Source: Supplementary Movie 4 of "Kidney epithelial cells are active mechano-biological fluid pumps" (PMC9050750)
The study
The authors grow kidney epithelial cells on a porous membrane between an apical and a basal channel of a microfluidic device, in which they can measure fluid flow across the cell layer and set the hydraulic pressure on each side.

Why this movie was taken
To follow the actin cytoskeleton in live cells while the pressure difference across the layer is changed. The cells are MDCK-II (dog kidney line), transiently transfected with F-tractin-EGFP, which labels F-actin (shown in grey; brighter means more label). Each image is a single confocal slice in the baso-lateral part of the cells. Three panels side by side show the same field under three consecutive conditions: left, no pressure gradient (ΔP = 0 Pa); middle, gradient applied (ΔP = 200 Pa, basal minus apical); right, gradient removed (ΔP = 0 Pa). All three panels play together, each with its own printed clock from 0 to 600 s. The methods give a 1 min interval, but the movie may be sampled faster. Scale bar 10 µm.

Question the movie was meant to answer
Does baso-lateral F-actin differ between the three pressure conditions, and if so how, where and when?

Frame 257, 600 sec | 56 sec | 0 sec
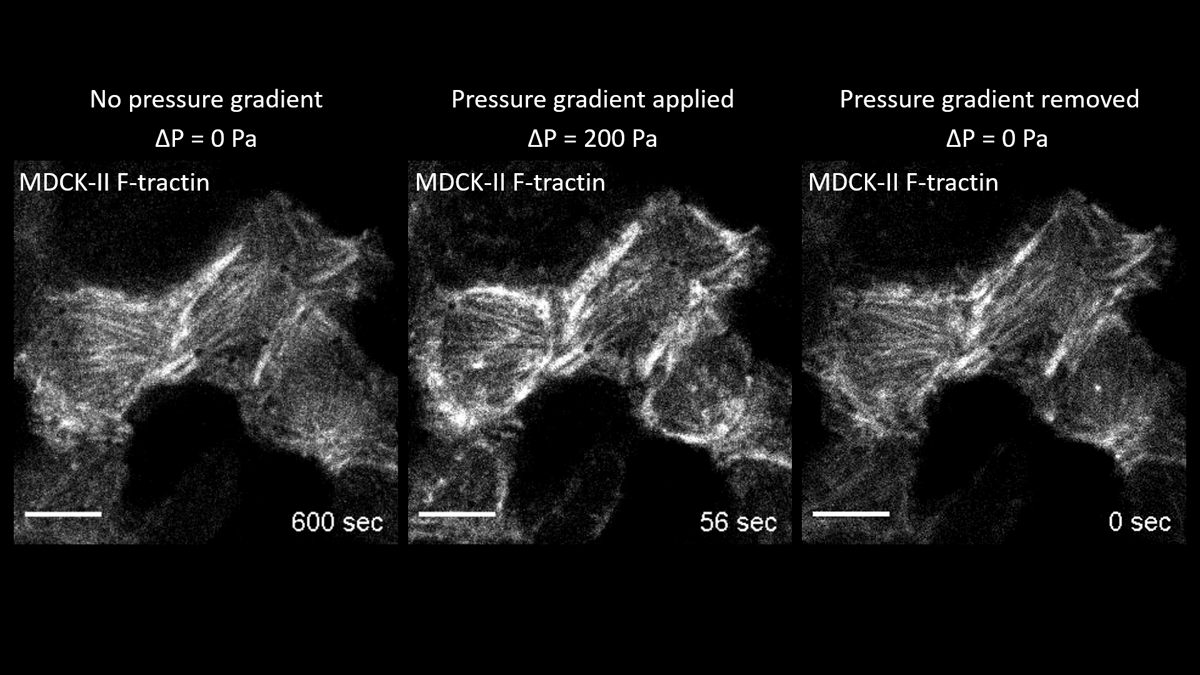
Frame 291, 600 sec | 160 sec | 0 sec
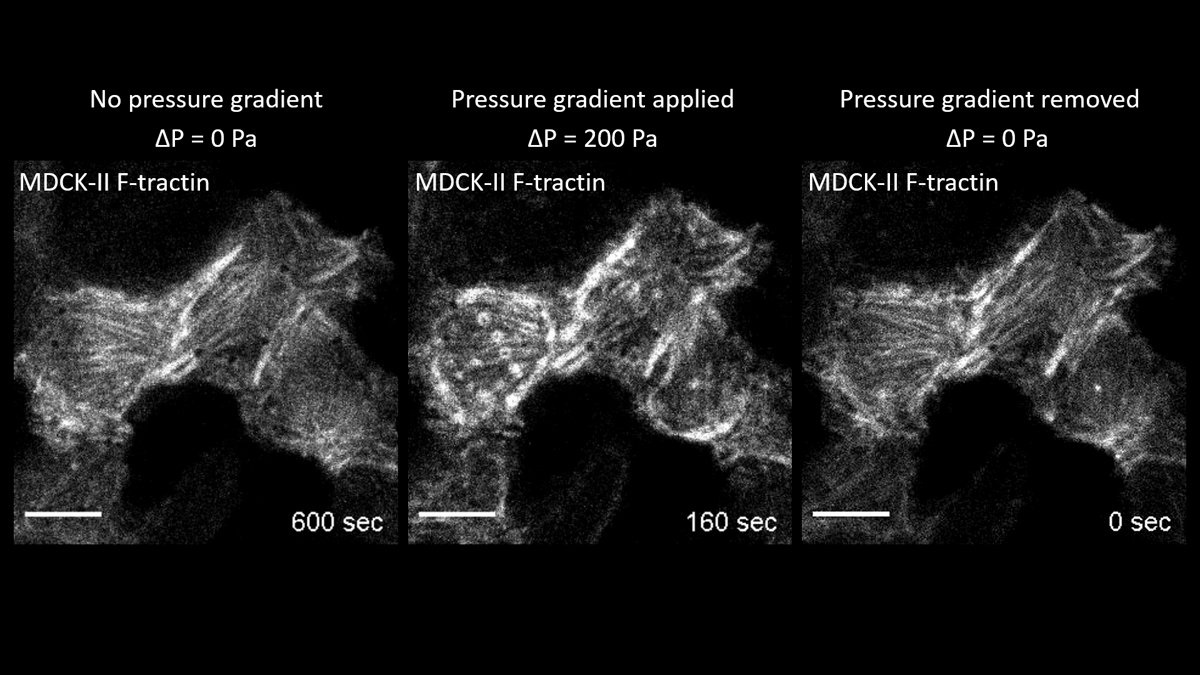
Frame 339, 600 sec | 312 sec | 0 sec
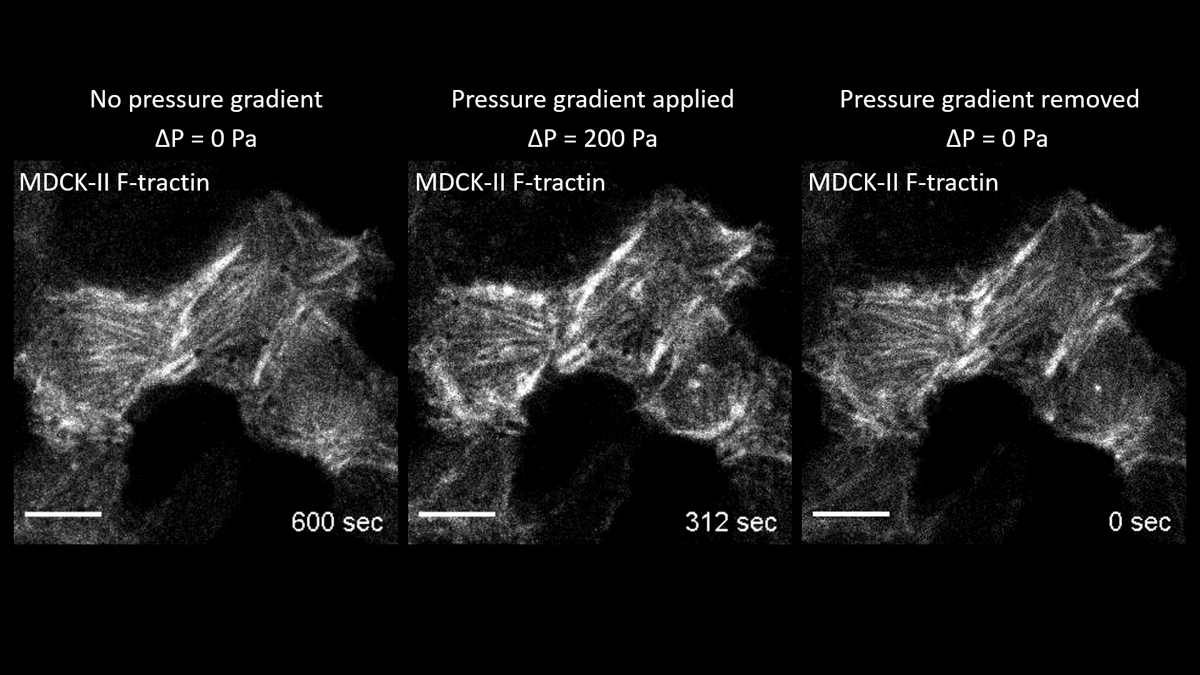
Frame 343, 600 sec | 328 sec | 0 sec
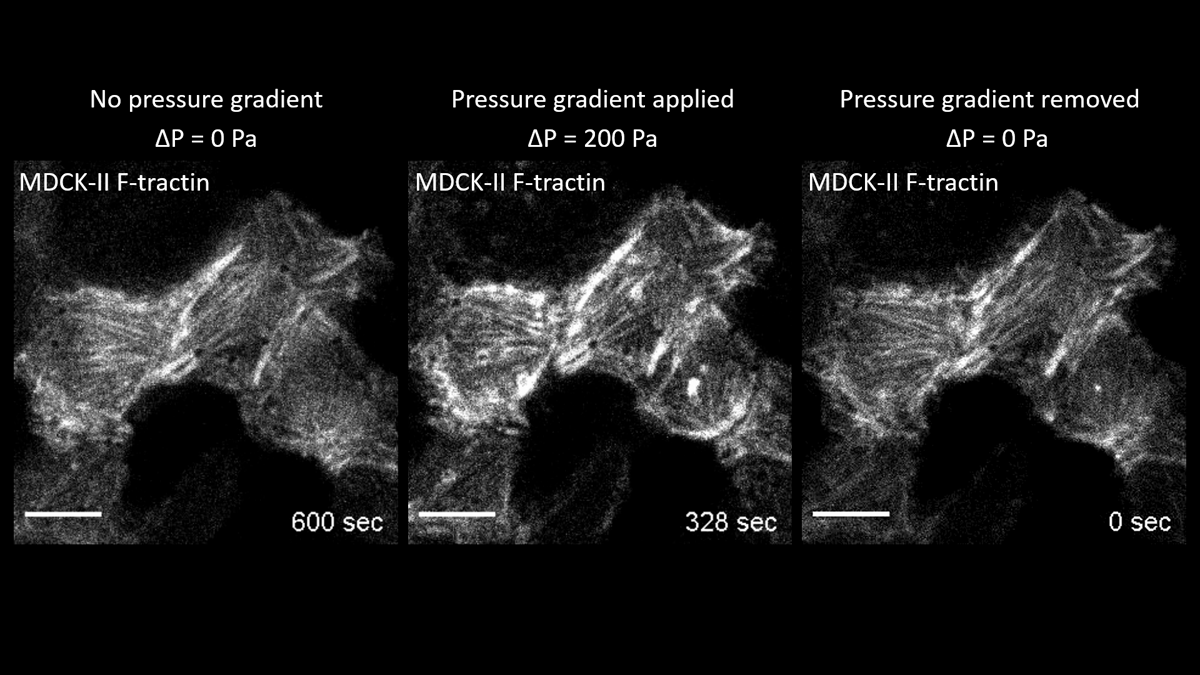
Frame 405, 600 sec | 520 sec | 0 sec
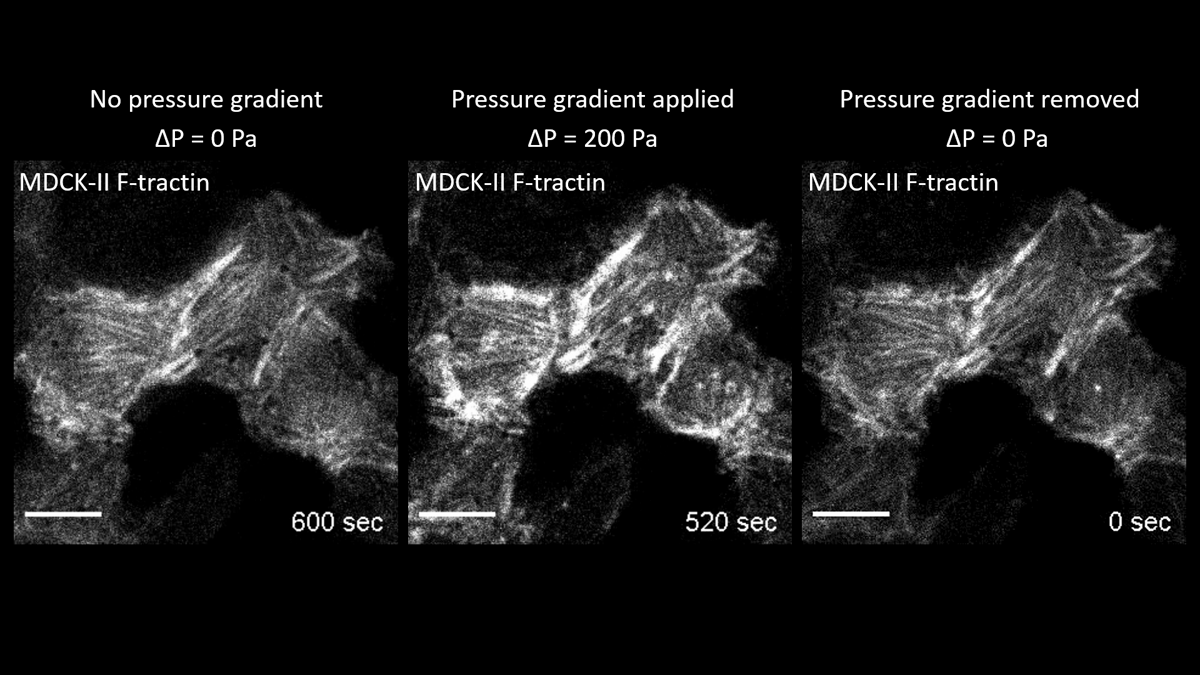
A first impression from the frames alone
Internal actin structures recur in asynchronous bouts under constant load. Seen: the fan cell has a large ring bout at about 100–208 s, few rings near 312 s, further rings at about 360–456 s, and a ring plus a spot at 600 s. The elongated cell has a strong spot near 392–400 s and the right-hand cell has its largest body near 328–344 s. Inference: the external pressure is nominally steady, so separate timing suggests a cell-autonomous excitable or relaxation cycle, such as bleb, actomyosin recruitment, retraction and new bleb, rather than one step response. Two bouts in one cell do not establish a period.

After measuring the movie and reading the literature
Pressure-induced actin rings keep appearing, apparently at random
In four kidney cells in one movie, small actin rings and spots kept forming and fading for as long as pressure was applied, but in none of the four did their timing show bouts or a cycle beyond what random formation would give.

The tests came out against the central idea, so that comes first: in none of the four cells examined do the actin structures come in bouts beyond chance, once tracks already present at the first image are set aside. The decisive experiments, a long record with logged pressure, z-stacks and calcium or Rho reporters, cannot be run here.

What is seen is solid. When basal pressure is raised by 200 Pa, small actin rings and spots appear inside the cells and go on appearing to the end of the 10 min record. Tracking found 14-21 per cell in four of four cells, against 1-4 in the zero-pressure panels. The events named by the first reader exist: a crowded fan cell at about 100-208 s, few rings by 288-312 s, more later, a large right-hand body near 328 s, a bright elongated-cell spot at 400 s.

Chance explains the apparent bouts. Each structure persists for about 12 images, 92-104 s on the printed clock, so a few chance births fill a cell for minutes and then leave it empty. In the fan cell, 10 of 21 births fall in the two named windows (p=0.23). Births, occupancy and autocorrelation match random turnover, across thresholds. The limits are real: injected bouts were detected in 5 of 6 series and uniform births flagged in 0 of 6, but mild bouts would often be missed, and the fan cell has the lowest p values.

Different timing between cells is compatible with independence, which needs no cycle. A shared low at about 240-312 s would point instead to a common response, pressure change or focus. It looked marginal, but after removing the common onset ramp it is significant for three cells at only one of five thresholds, and not at all without median subtraction. I leave it open at low probability.

The source paper already describes 'asynchronous spatio-temporal cortical invaginations', and Fig. 3f shows their mean number rising to about 7.2, dipping to about 4.9 and recovering to about 6 under held pressure, in eight cells. It claims no single-cell cycle. Inverse-bleb papers describe pressure-driven invagination followed by actomyosin assembly, a possible mechanism for each event that this movie does not test.

One caution: the paper's 15 s lifetime, the movie's 8 s clock and the Methods' 1 min interval disagree. Image counts are safe; seconds are not.

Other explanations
(1) Cell-autonomous excitable or relaxation cycle: about 0.08. For: visible peaks at different times; no birth in the fan cell between 168 and 312 s. Against: 0 of 4 cells bursty after corrections, no late autocorrelation peak in any of the four, no site reuse in 3 of 3 tested. Reporters and a long record would be needed; cannot be run here. 
(2) Shared damped step response (overshoot, trough, recovery), alone or on top of random turnover: about 0.12. For: mean occupancy is lower at 240-312 s than at 104-200 s in 4 of 4 cells at all five median-subtracted thresholds; four-cell synchrony after the onset p<0.001, 0.003, 0.083, 0.072, 0.40; Fig. 3f mean falls from about 7.2 to about 4.9 and recovers to about 6. Against: without median subtraction the drop appears in only 2 of 4 cells at the usable threshold and synchrony p=0.31-0.64; three-cell synchrony after onset is significant at 1 of 5 thresholds; Fig. 3f SEM bands are wide. 
(3) Channel-pressure fluctuation: about 0.05; no pressure log, so untestable. 
(4) Focus change: about 0.05 as cause of the rise and fall. Lateral drift up to about 4 and 8 px was corrected. Sharpness follows occupancy little (r=-0.19), but mean brightness does (r=0.66), partly perhaps because the structures are bright. Axial focus cannot be checked in one slice. 
(5) Noise or display scaling as cause of the structures: under 0.03.

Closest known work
Nearest: PMC9050750 (source, opened): same cells and rings, called asynchronous, counted over time; no test of recurrence in single cells. Left as new: only the negative test, that births in this movie are not distinguishable from random. 
PMC9944300 (passages opened): model of basal-pressure-driven inverse blebs or giant vacuoles in Schlemm's canal endothelium, with actin and myosin building a contractile shell; same kind of process, different cells, lifetimes of tens of minutes. 
PMC7603353 (passages opened): cites pressure-driven inverse blebs retracted by local transient actomyosin, and images actin assembly before retraction of outward basal blebs in vessels; different cell and direction. 
PMC13244296 (passages opened): asynchronous calcium oscillations in neighbouring unloaded MDCK cells; no rings or pressure. 
PMC4696811 (passages opened): basal-to-apical pressure on MDCK I gives multilayering with spherical F-actin around cavities; different structure.

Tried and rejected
Burstiness per cell at five thresholds, with and without the onset and median subtraction: none significant except the lower-left cell's first-image tracks, which vanish on correction. Late autocorrelation: none. Site reuse: none. Pairwise occupancy correlations: elongated-right 0.67 (shift p=0.02), fan-lower-left 0.47 (p=0.11), fan-right 0.32, fan-elongated 0.24, lower-left with elongated -0.31 and with right -0.20; 1 of 6 nominally significant, none significantly negative was tested for or claimed. Antisynchrony of summed occupancy: none (lowest p=0.24). My first draft gave the shared low more weight; excluding the onset weakened it. Radial profiles showed centre brightness rising and falling but no mean ring-to-spot sequence. First injected-spot control failed because spots were too faint; repeated brighter.

